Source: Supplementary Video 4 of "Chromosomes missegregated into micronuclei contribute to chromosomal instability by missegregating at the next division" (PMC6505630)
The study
The authors use live PtK1 cells to follow micronuclei that each contain a whole chromosome. Cells are treated with STLC for 3 h, the drug is washed out to produce lagging chromosomes, and these form micronuclei when the cells leave mitosis. Imaging starts about 24 h after washout, to examine the next mitosis.

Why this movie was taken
It is one of the long-term recordings of cells that already carry a micronucleus and enter mitosis. It is a single-panel, phase-contrast movie with no fluorescent marker; condensed chromosomes look dark (phase-dense). 40x/0.6 NA objective, one image every 3 min, 58 frames. The printed clock runs from -54 to 117 min; the caption says time is relative to anaphase onset. Scale bar 5 µm according to the video caption (the related figure gives 10 µm, so the scale is uncertain).

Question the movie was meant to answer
How do the micronucleus and the chromosomes of this cell look and behave through mitosis, and what do the daughter cells contain afterwards?

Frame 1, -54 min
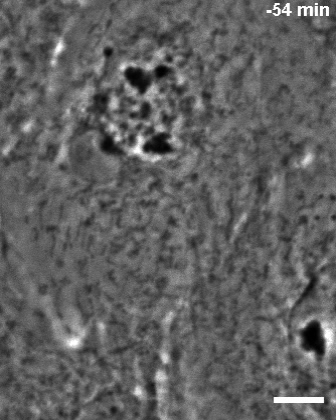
This is a PtK1 cell, a rat-kangaroo kidney epithelial cell with only about a dozen large chromosomes that stays flat in mitosis, so its chromosomes can be followed without a label. Normally the chromosomes condense in prophase, the nuclear envelope breaks down, and spindle microtubules capture the kinetochores, align the chromosomes and separate the sisters at anaphase. Here, STLC blocked the kinesin Eg5 in an earlier division; washout favours faulty kinetochore attachments, and a chromosome that lags can be enclosed in its own envelope as a micronucleus. The experiment asks whether such a chromosome condenses, rejoins the others and segregates properly.

The main nucleus is probably in prophase when the recording starts: its interior is coarsely mottled with dark grains and short segments, as expected of condensing chromosomes, some seen end-on. The larger, very dense bodies near its edge could be nucleoli not yet disassembled or clumped chromatin; phase contrast alone cannot separate these. A smooth, rounded compartment abutting the nucleus is the likely micronucleus, although a vacuole is not excluded. It holds a broad, slightly darker patch but no coarse dark texture, so if it contains a chromosome, that chromatin seems less condensed than the main set. No spindle is evident yet.

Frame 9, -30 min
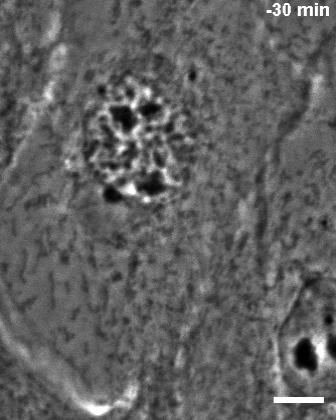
The main nucleus advances slowly through prophase. Its chromatin grains thicken and join into coarser, winding dark segments separated by clearer nucleoplasm, as expected when condensin and topoisomerase II compact chromosomes. They still fill a rounded territory, with no central gathering or spindle-shaped clearing, so the envelope is probably intact and microtubules have not yet captured kinetochores.

The large dense bodies are more likely nucleoli than clumped chromatin: a neighbouring nucleus with a smooth outline and no condensed threads, probably in interphase, contains similar bodies. Most persist, but one at the nuclear margin beside the micronucleus side fades by about -33 min, either through early disassembly or by moving out of focus.

The likely micronucleus stays against the nucleus but loses contrast by -30 min, without developing visible chromosome threads. Its chromatin may be condensing late, but a change in focus could also explain the fading; rupture cannot be inferred. The nucleus and micronucleus shift together relative to the neighbour, probably as the cell moves.

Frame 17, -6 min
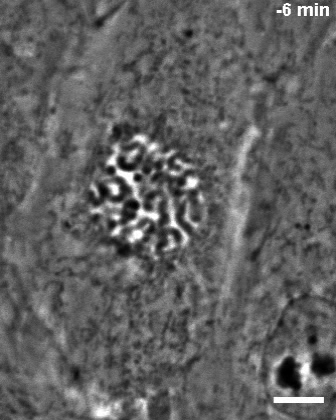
The main nucleus passes from mid to late prophase as its nucleoli disassemble and its chromosomes become separate, thick, winding rods. The large dense bodies shrink and lose density, one turning ring-like by about -21 min, and most are gone between -15 and -9 min. The neighbour's stay dense, which rules out a simple focus change and confirms that these were nucleoli. Rising CDK1 activity, which shuts off ribosomal RNA synthesis, is the probable cause, while condensin keeps shortening the chromosomes.

The chromosomes still fill a rounded territory with no plate, so the envelope is probably intact or only just failing. PtK1 cells usually need tens of minutes from this stage to anaphase, so clock zero, which the caption places at anaphase onset, may instead mark envelope breakdown.

The likely micronucleus keeps a recognisable grey body until about -15 min, with a pale crescent beside it that is brightest around -15 to -12 min; by -6 min only a faint, pale patch is left beside the nucleus. No threads develop in it while the main chromosomes become rods, so its chromatin is probably condensing late or poorly. A small dense body persists at that margin, either a nucleolar remnant or condensed chromatin.

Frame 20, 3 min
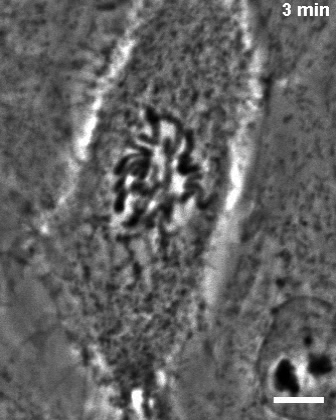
The cell enters prometaphase between 0 and 3 min. Up to 0 min the chromosomes keep thickening into smooth rods within a rounded nucleus, many against its edge; one frame later that territory has contracted, its outline is broken, and the chromosomes are bent and regrouped around a clearer centre. This abrupt change fits nuclear envelope breakdown, which lets spindle microtubules and dynein act on kinetochores and chromosome arms, although the spindle itself is not visible. Clock zero therefore marks breakdown rather than anaphase onset, as suspected.

The cell margins draw inward and brighten, probably because the cell loosens its adhesions and thickens as actomyosin tension rises.

The small dense body at the micronucleus side is lost by -3 min, favouring a nucleolar remnant. At 3 min, thin dark strands lie beyond the main set, where the pale patch had been. They could be poorly condensed micronuclear chromatin, but mitochondria or membranes are equally possible; the micronucleus's fate remains unresolved.

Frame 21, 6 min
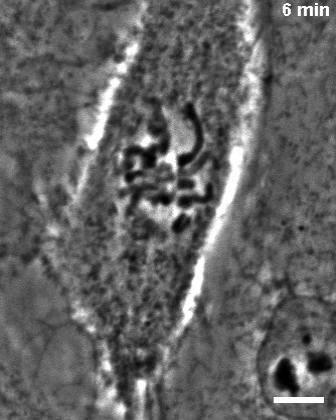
The condensed chromosomes are being reorganised by a young spindle, as expected in prometaphase. Within 3 min the tangle of bent rods opens up: several arms now lie side by side across the cell's long axis, with ends meeting near a central line, while one long chromosome still curves away. Organelle-poor clearings above and below them suggest a spindle along the long axis, although no fibres or poles are visible. Microtubule capture of kinetochores and arm-pushing by chromokinesins probably drive this rapid change. Some rods look paler, probably because they lie at another height. There is no compact metaphase plate yet.

The strands beyond the main set do not persist, which weakens the idea that they were micronuclear chromatin. A faint, grainy patch remains on that side, and a short dense rod sits slightly apart, but neither can be traced to the micronucleus.

The cell's flanks keep brightening, especially along one edge, consistent with continued retraction and thickening.

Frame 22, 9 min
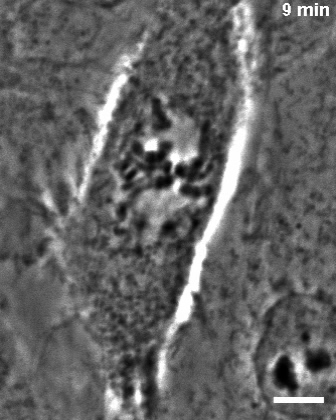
The prometaphase spindle is now congressing most chromosomes. In 3 min the loosely spread rods have drawn into a narrower, uneven band of short, dense segments across the cell, probably through bipolar kinetochore attachment and motor-driven movement. The chromosomes have probably not shortened that fast; their arms have more likely tilted out of the focal plane. The smooth zones on both sides of the band have widened, consistent with two growing half-spindles that exclude granules and mitochondria, although fibres and poles remain unseen.

Alignment is incomplete. A dense piece lies toward one pole, and the short rod noted earlier remains well off the band on the opposite side, now blurrier. These may be chromosomes attached to only one pole, which is common this early and not in itself a sign of error. Neither can be identified as the micronuclear chromosome, and no separate micronucleus is recognisable.

The flanks draw in further, leaving fine streaks on one side that are probably retraction fibres.

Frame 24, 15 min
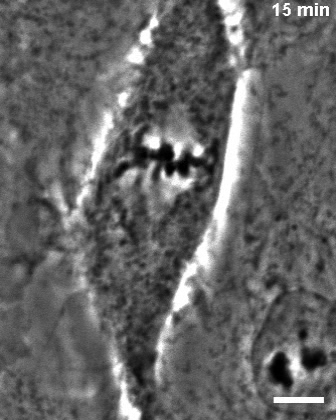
The cell completes most of its congression, going from scattered prometaphase chromosomes to a near-metaphase plate by 15 min. At 12 min the arms reappear as long rods radiating from a central line, which supports the earlier idea that they had tilted rather than shortened. One frame later they form a compact, slightly stepped bar across the cell. The rod lying toward one pole nears the others by 12 min and is no longer separate at 15 min. It has probably joined the plate, by sliding along spindle microtubules (CENP-E) or by gaining attachment to the opposite pole.

The short rod on the opposite side is gone by 12 min, through either congression or defocus. One plate edge still trails outward, perhaps a peripheral chromosome or just its arms.

No separate micronucleus or obvious uncondensed chromatin is visible; the micronuclear chromosome may be in the plate, but this cannot be shown. The lower cell body narrows further as its margins retract.

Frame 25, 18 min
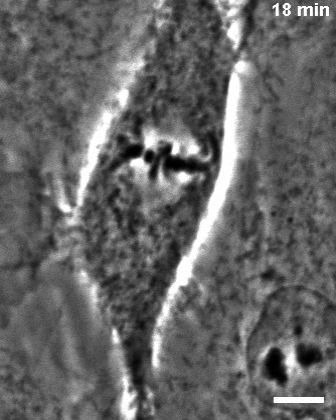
The cell holds its chromosomes near the spindle equator and keeps adjusting them, so it is in late prometaphase or early metaphase. The plate still spans the cell, but the two dense lobes that hung below one half at 15 min have merged into a thinner, straighter bar. Near the middle, a small round body, probably a chromosome or arm seen end-on, now sits beside a rod pointing along the spindle axis. Such rearrangement fits kinetochore microtubules growing and shrinking while chromosomes oscillate, as is known in PtK1 cells, although turning arms or focus could contribute.

Arms still trail from both plate edges, as is common for peripheral chromosomes in these cells. Sister separation has not begun, so the checkpoint may still be restraining anaphase, though its state cannot be seen.

No separate micronucleus or stray chromosome is recognisable, and nothing identifies the micronuclear chromosome within the plate. The flanks become smoother and the lower cell body narrows slightly, consistent with continued cortical tension and retraction.

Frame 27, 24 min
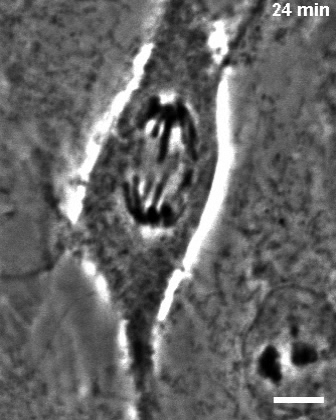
The cell satisfies its spindle checkpoint and enters anaphase between 21 and 24 min, roughly 20 min after envelope breakdown. At 21 min the chromosomes still form one band, more jagged than before; one frame later two sets lie well apart along the cell's long axis. APC/C-driven destruction of securin and cyclin B, with separase cutting cohesin, is the known trigger. Each set leads with a dense poleward end while the long arms trail inward, as expected when shortening kinetochore microtubules pull on centromeres. Spindle elongation probably adds to the separation, but without visible poles the two cannot be separated.

A short, dense segment lies alone between the sets, near one spindle edge and closer to the lower set. It could be a lagging chromatid, or just the in-focus part of a trailing arm. Nothing links it to the micronucleus, and no separate micronucleus is recognisable. The cell shows no clear cleavage furrow yet.

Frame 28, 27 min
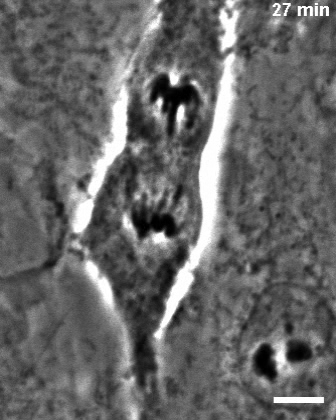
The cell moves into late anaphase and probably begins cytokinesis. The dense poleward cores of the two sets move apart by roughly another third, far less than in the previous 3 min, so most of the initial separation was already done. Each set packs into a denser cluster near its pole, and the trailing arms look shorter, as expected when they are drawn in behind the centromeres, though tilt may add to this. Spindle elongation, driven by sliding of midzone microtubules, probably accounts for much of the remaining separation.

Between the sets, the cell narrows markedly: one flank bends inward and the other kinks. This fits an early cleavage furrow, where midzone signals activate RhoA and an actomyosin ring, although general flank retraction could contribute.

The isolated segment now lies closer to the lower set, in line with its outermost arm, and moves with it. This favours a trailing arm or a lagging chromatid catching up, rather than one stranded at the midzone. Along the opposite flank of the lower set, a thin grey streak extends toward the furrow; it is barely darker than the cytoplasm, so it could be a poorly condensed laggard or only granules. No micronucleus is recognisable.

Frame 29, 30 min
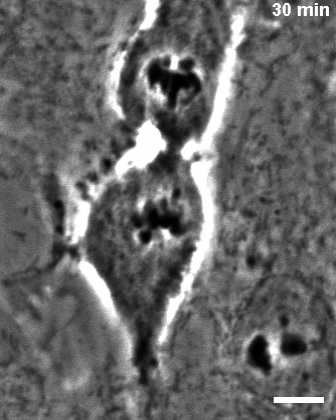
The cell carries out most of its cytokinesis in these 3 min. The slight narrowing at 27 min has become a deep furrow that leaves only a thin neck between the two halves, which confirms it was a cleavage furrow rather than general flank retraction. RhoA-driven actomyosin contraction at the equator is the known engine. One flank cuts in further than the other, perhaps because the neighbours and remaining adhesions resist unevenly.

The chromosome sets still move apart, but only about half as far as in the previous 3 min, so anaphase movement is slowing toward its end. Their arms are drawn in and each set is clumping, as expected before nuclear envelopes reassemble, but no envelope is visible yet. The upper set keeps one shortened trailing arm that ends short of the neck. The neck itself is dark, probably from compacted midzone and cytoplasm, though a thin chromatin strand cannot be excluded.

A small dense body still lies just equatorward of the lower set, probably the earlier isolated segment. It may be an arm tip or a laggard, and could yet form a micronucleus.

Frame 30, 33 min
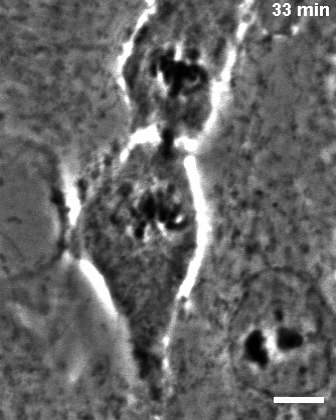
The daughters finish furrow ingression and begin to flatten. The broad neck of 30 min has become a short, dense bar between them, as expected when the actomyosin ring compacts the spindle midzone into an intercellular bridge and midbody. A trapped chromatin strand now seems less likely, since neither chromosome set visibly reaches the bar, but it is not excluded. Abscission usually comes much later. The bright edges thin, especially along the upper daughter and the lower daughter's shoulder, which fits renewed adhesion and spreading as CDK1 activity falls.

The chromosome sets stay about equally far apart, so anaphase movement has essentially ended. Both look looser, with separate curved rods, but the neighbour's nuclear outline has sharpened too, so refocusing may explain this rather than decondensation. No new envelope is visible.

The small body equatorward of the lower set persists but is fainter. A second grey body now appears beside that set, toward the opposite flank; it could be a peripheral chromosome or an organelle. No micronucleus can be identified.

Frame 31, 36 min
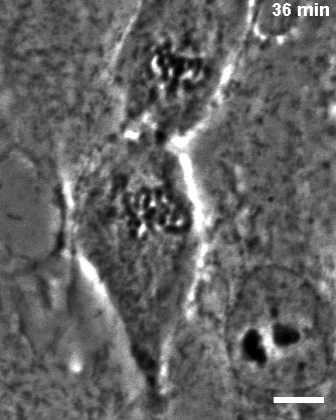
The daughters re-spread quickly while their chromosomes begin returning toward an interphase state, so the cell is now in telophase. The bright edge thins along most of the upper daughter and on the lower daughter's shoulder, as expected when adhesions rebuild and cortical tension falls; the opposite flank near the furrow stays thick. The dense bar between them shortens to a small round body, probably the midbody, compacted as midzone microtubules bundle, although tilt could add to this. No chromatin visibly spans it, which further weakens the idea of a trapped strand.

Both chromosome sets loosen into finer, paler-centred segments, and the lower one spreads wider. The neighbour's nucleoli stay about as sharp, so early decondensation now seems likelier than refocusing alone. No continuous envelope is visible, though one may already be assembling on the chromatin.

The grey body beside the lower set persists, and a small dark one lies between the upper set and the midbody. Either could be a separate chromosome or an organelle; neither is yet a recognisable micronucleus.

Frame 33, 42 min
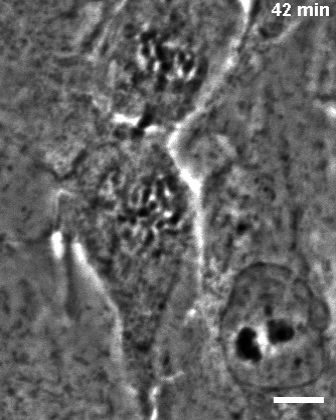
Both daughters continue through telophase, spreading again while their chromosomes decondense. The chromosome sets keep their separation but open into looser arrays of short, paler-centred segments. The change is clearest in the lower daughter by 42 min, where the set occupies a wider territory. Falling CDK1 activity and phosphatase action probably relax the chromatin and let membranes assemble on it, but neither set has a continuous nuclear outline like the neighbour's.

The bright edges thin further on both daughters, consistent with flattening and renewed adhesion. Between the daughters, the compact midbody of 36 and 39 min becomes a slanted, two-part bar crossing their border. The bridge has probably tilted or been stretched as they spread, so the shortening at 36 min may also have been mostly tilt. Abscission is not evident.

The grey body beside the lower set now resembles a patchy, pale-centred loop. It could be a separate chromosome starting its own micronucleus, but organelles or a loosened edge of the set are equally possible. The small dark body near the upper set is no longer distinct.

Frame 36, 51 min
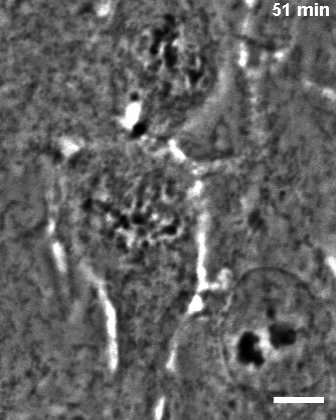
Both daughters flatten substantially while their chromosomes decondense more gradually. The long bright rim of the upper daughter fades within the first 3 to 6 min, and the lower daughter's tapered end widens by 51 min. This fits adhesion rebuilding and Rac/Arp2/3-driven actin protrusion as mitotic cortical tension falls. The remaining bright borders break into short segments, probably where the edges are still thick.

The midbody changes from a slanted bar into a dense, compact body by 48 min and stays beside a bright patch, probably a thick edge or gap at the bridge. Bundled midzone microtubules may be compacting, but tilt is also possible; abscission is not evident. The small dark body nearby cannot be identified as chromatin.

Both sets become grainier and paler in places, but keep dense clumps and lack a clear nuclear envelope. The rim of the lower daughter's patchy loop breaks into dark grains that run into the main set by 51 min, but its pale centre stays in the same place beside the set in every frame. This could be a peripheral chromosome forming its own small nucleus or a loosened nuclear edge; the continuity with the main set leaves both open, and organelles remain possible.

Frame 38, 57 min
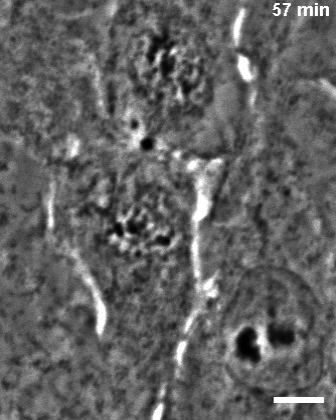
Both daughters continue from telophase toward G1, with their chromatin drawing into rounder, finer-grained territories that are probably nuclei reassembling. In the lower daughter the separate short segments give way to a compact, granular cluster holding two or three dense clumps. These clumps persist throughout, so they could be chromatin that is slow to decondense or sites where nucleoli are starting to rebuild around ribosomal genes. Membrane has probably sealed around much of the chromatin, but neither nucleus shows the continuous outline of the neighbour's.

The dark grains extending from the lower nucleus toward one flank persist at 54 min but are fainter by 57 min. The pale patch they border does not fade: it stays beside the nucleus and lengthens into an oval, partly edged by grey material. A peripheral chromosome swelling inside its own envelope would look like this, as would a nuclear lobe or a vacuole.

The lower daughter's tapered end widens further as adhesion-driven spreading continues. The bright patch beside the midbody shrinks, probably as the daughters close or flatten the gap there. The midbody stays dense and round, with no sign of abscission. A small round body lies near it, more likely a granule than chromatin.

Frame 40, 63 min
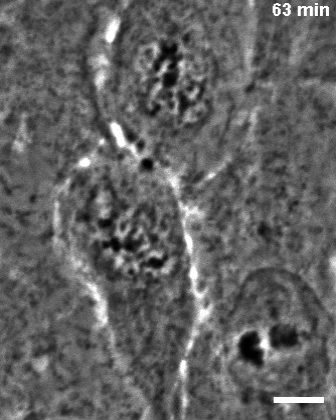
Both daughters keep rebuilding interphase nuclei. Chromatin in each forms a rounder, granular territory, and faint stretches of a dark boundary now border the upper one, probably reassembling envelope, though still less continuous than the neighbour's. The dense clumps keep nearly the same arrangement within each nucleus, so large-scale chromatin order changes little while the finer texture relaxes. They may be slow-decondensing chromatin or early nucleolar sites.

Beside the lower nucleus, the pale patch sharpens at 60 to 63 min into an elongated compartment with a dark rim, and a dense clump lies at its base. It occupies the place of the earlier loop and grains, so it probably grew from them. It could be a new micronucleus, a nuclear lobe or an organelle-bounded space; its link to the original micronucleus is unknown.

The wide bright gap beside the midbody closes into thin borders, probably as the daughters and neighbours rebuild contacts. The midbody stays dense and shifts with the daughters, without evident abscission.

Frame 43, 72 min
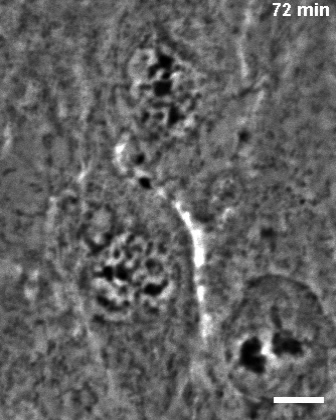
The daughters settle further into early G1, spreading and moving their nuclei about a tenth further apart while they rebuild them. The lower nucleus shifts away from the midbody, probably pulled by microtubule motors or carried by the spreading cytoplasm. The upper daughter's bright rim is largely gone by 66 min and the lower daughter's outer flank fades by 69 min, but the border facing the neighbour stays thick.

The dense clumps keep their positions and stand out more sharply as the surrounding chromatin becomes finer. This makes nucleolar reassembly somewhat likelier than slow decondensation, though they remain smaller than the neighbour's nucleoli.

The pale compartment beside the lower nucleus rounds up by 66 min, with a dark rim and a dense crescent at its base, and follows the nucleus, though fainter by 72 min. Its persistence favours a micronucleus or nuclear lobe, but a vacuole is not excluded. Its mostly clear interior suggests loosely packed chromatin; in HeLa cells, micronuclei made from lagging chromatids were also more relaxed than the main nucleus at this stage (PMC2851613). The upper nucleus shows a smaller, paler bulge at its edge from 66 to 72 min, which calls for caution, since a nuclear lobe can look similar.

The midbody persists without evident abscission.

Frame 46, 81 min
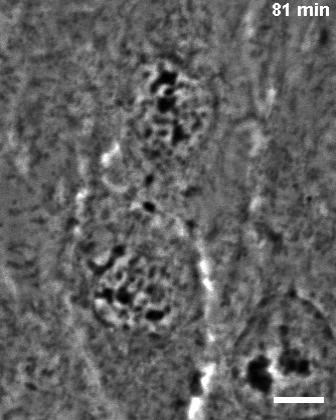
Both daughters continue nuclear reassembly in early G1. The upper nucleus becomes broader and rounder, and by 81 min a faint arc borders its side, probably envelope around a nucleus swelling by protein import. Fine grains replace more of the coarse texture in both nuclei, while the dense clumps keep their arrangement. A grey, round body in the lower nucleus could be another early nucleolus.

The dense crescent at the base of the pale compartment sharpens and curves along the side facing the lower nucleus. This supports a chromatin-bearing micronucleus or nuclear lobe, with chromatin concentrated at one edge, but a vacuole indenting the nucleus would look similar, and focus may help.

The border with the neighbour thins and breaks up after 78 min, consistent with flattening and contact formation. The midbody persists; the small body nearby keeps its spacing from it, so it may belong to the bridge rather than being a free granule. The neighbour's nucleus shifts the same way, so most movement is shared; the daughter nuclei separate only slightly.

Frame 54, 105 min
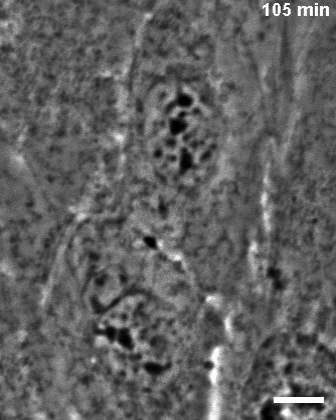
Both daughters advance into early G1, and the lower one now very probably carries a micronucleus. The pale compartment enlarges into a rounded body with a nearly complete dark rim from about 90 min. Its dense crescent lengthens into a continuous curved boundary against the main nucleus, and small dense bodies lie within it or at its rim, one from about 87 min and more by 102 min. An envelope around a chromosome swelling by protein import fits this better than an empty vacuole, although a nuclear lobe remains possible. The isolated segment of anaphase lay on the opposite flank of this chromosome set, so it is an unlikely source; the grey body seen from 33 min on this flank is a better one. Whether that was the original micronuclear chromosome cannot be traced.

The upper nucleus gains a clearer oval outline. Its earlier pale bulge now lies inside that outline and was therefore part of the nucleus, whereas the lower daughter's compartment stays separate. Its dense clumps become smoother and rounder while fine texture fades in both nuclei, favouring nucleolar rebuilding as ribosomal transcription resumes.

The gap beside the bridge closes by about 93 min, and the thick border with the neighbour shortens and breaks up, probably through spreading and contact formation. The midbody persists at the daughters' thin border, without evident abscission. Most movement is shared with the neighbour, though the daughter nuclei separate by about another tenth.

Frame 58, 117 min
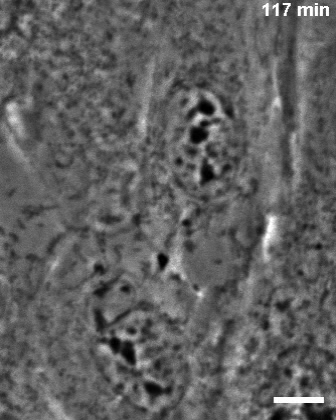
Both daughters consolidate early G1, and the lower one still carries the probable micronucleus at the end of the recording. Its rounded compartment, dense crescent and small internal or rim-associated bodies last from 105 to 117 min and move with the main nucleus. This stability argues against a transient vacuole, although a nuclear lobe remains possible. The upper daughter has no comparable compartment. Its oval nuclear outline becomes more continuous, consistent with a maturing envelope, while the rounded dense bodies, probably nucleoli, barely change.

The lower daughter's thick border with the neighbour fades by 111 min, probably as the edges flatten and form contacts. Beside the midbody, a smooth, granule-poor area expands by 114 to 117 min behind a shifted border. It is probably a thin lamella advancing by actin polymerisation, though its parent cell is unclear. The midbody persists, so abscission is not evident.

The outcome is therefore probably one daughter with a micronucleus and one without, but the original micronuclear chromosome's fate cannot be traced without a label.

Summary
A PtK1 cell condenses its chromosomes, breaks down its nuclear envelope so that spindle microtubules can capture kinetochores, aligns and separates the sisters, then divides and rebuilds two nuclei. From -54 to -6 min the main nucleus passes through prophase: chromatin grains thicken into rods, and nucleoli disassemble, mostly between -15 and -9 min, beside a smooth compartment that is probably the micronucleus. The envelope breaks down between 0 and 3 min. Chromosomes congress by 15 min, probably through motors and bipolar attachment, and separate between 21 and 24 min, presumably once the checkpoint is satisfied. The sets stop moving apart at about 30 min. A furrow, evident at 27 min, leaves a thin neck by 30 min, and a midbody follows. From 33 min the daughters re-spread and their chromatin decondenses, with nuclei and probable nucleoli re-forming in early G1. A pale-centred loop beside the lower chromosome set at 42 min persists, gains a dark rim by 60 to 66 min and becomes a rounded compartment that lasts to 117 min. The midbody also persists, without evident abscission.

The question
Partly answered. The probable micronucleus abuts the prophase nucleus at -54 min, is recognisable to about -15 min and fades by -6 min without showing condensed threads, although defocus could hide them. The main chromosomes condense, nearly all join the plate (15 to 21 min) and segregate into two sets (24 to 30 min). A small segment lies apart near the lower set at 24 to 33 min, but it is probably an arm tip and lies on the flank opposite the later compartment. A grey body on the compartment's own flank, distinct from 33 to 36 min, is the better candidate for a lagging chromosome. Afterwards the upper daughter has a nucleus without a visible micronucleus, while the lower one very probably carries a micronucleus; a nuclear lobe is not excluded. Whether this holds the original micronuclear chromosome cannot be told from the images. The caption of Video 4 (undercondensed micronucleus at envelope breakdown, then a laggard and a new micronucleus in one daughter) fits this recording; the Video 3 cell instead has a chromosome that never aligns.

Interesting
1. The candidate micronucleus shows no threads while the main chromosomes condense: its texture stays close to that of cytoplasm while nuclear contrast rises by more than half. Its chromatin may condense late or poorly, for example through defective import, which is known in RPE-1 micronuclei (PMC6051344), or faulty replication. Confidence is moderate to low, because focus changes. Live H2B with an import reporter, followed by EdU and phospho-H3 staining, would test this.

2. Anaphase begins about 18 to 24 min after envelope breakdown, with no obvious prolonged arrest. The micronuclear chromosome may attach adequately, or a faulty attachment may escape the checkpoint; in RPE-1 cells misaligned micronuclear chromatids carried little Mad1 and did not lengthen mitosis (PMC6051344), and the Video 3 cell enters anaphase after a similar interval despite its unaligned chromosome. The interval is well supported, but the explanation here is a guess. Mad1 or Mad2 with a kinetochore marker, compared with cells lacking micronuclei, would separate these. The clock's zero matches envelope breakdown, not anaphase as the caption says, so timings need checking.

3. The lower daughter's compartment can be followed back to the pale-centred loop at 42 min, in the place of a grey body seen from 33 min. A peripheral or lagging chromosome may have built its own envelope and swelled by protein import. Confidence is fairly good from 42 min and low before that. The upper nucleus had a smaller pale bulge (63 to 81 min) that ended up inside its outline, so lobes do occur. Photoactivating micronuclear histone before mitosis, with lamin B1 imaging, would trace it.

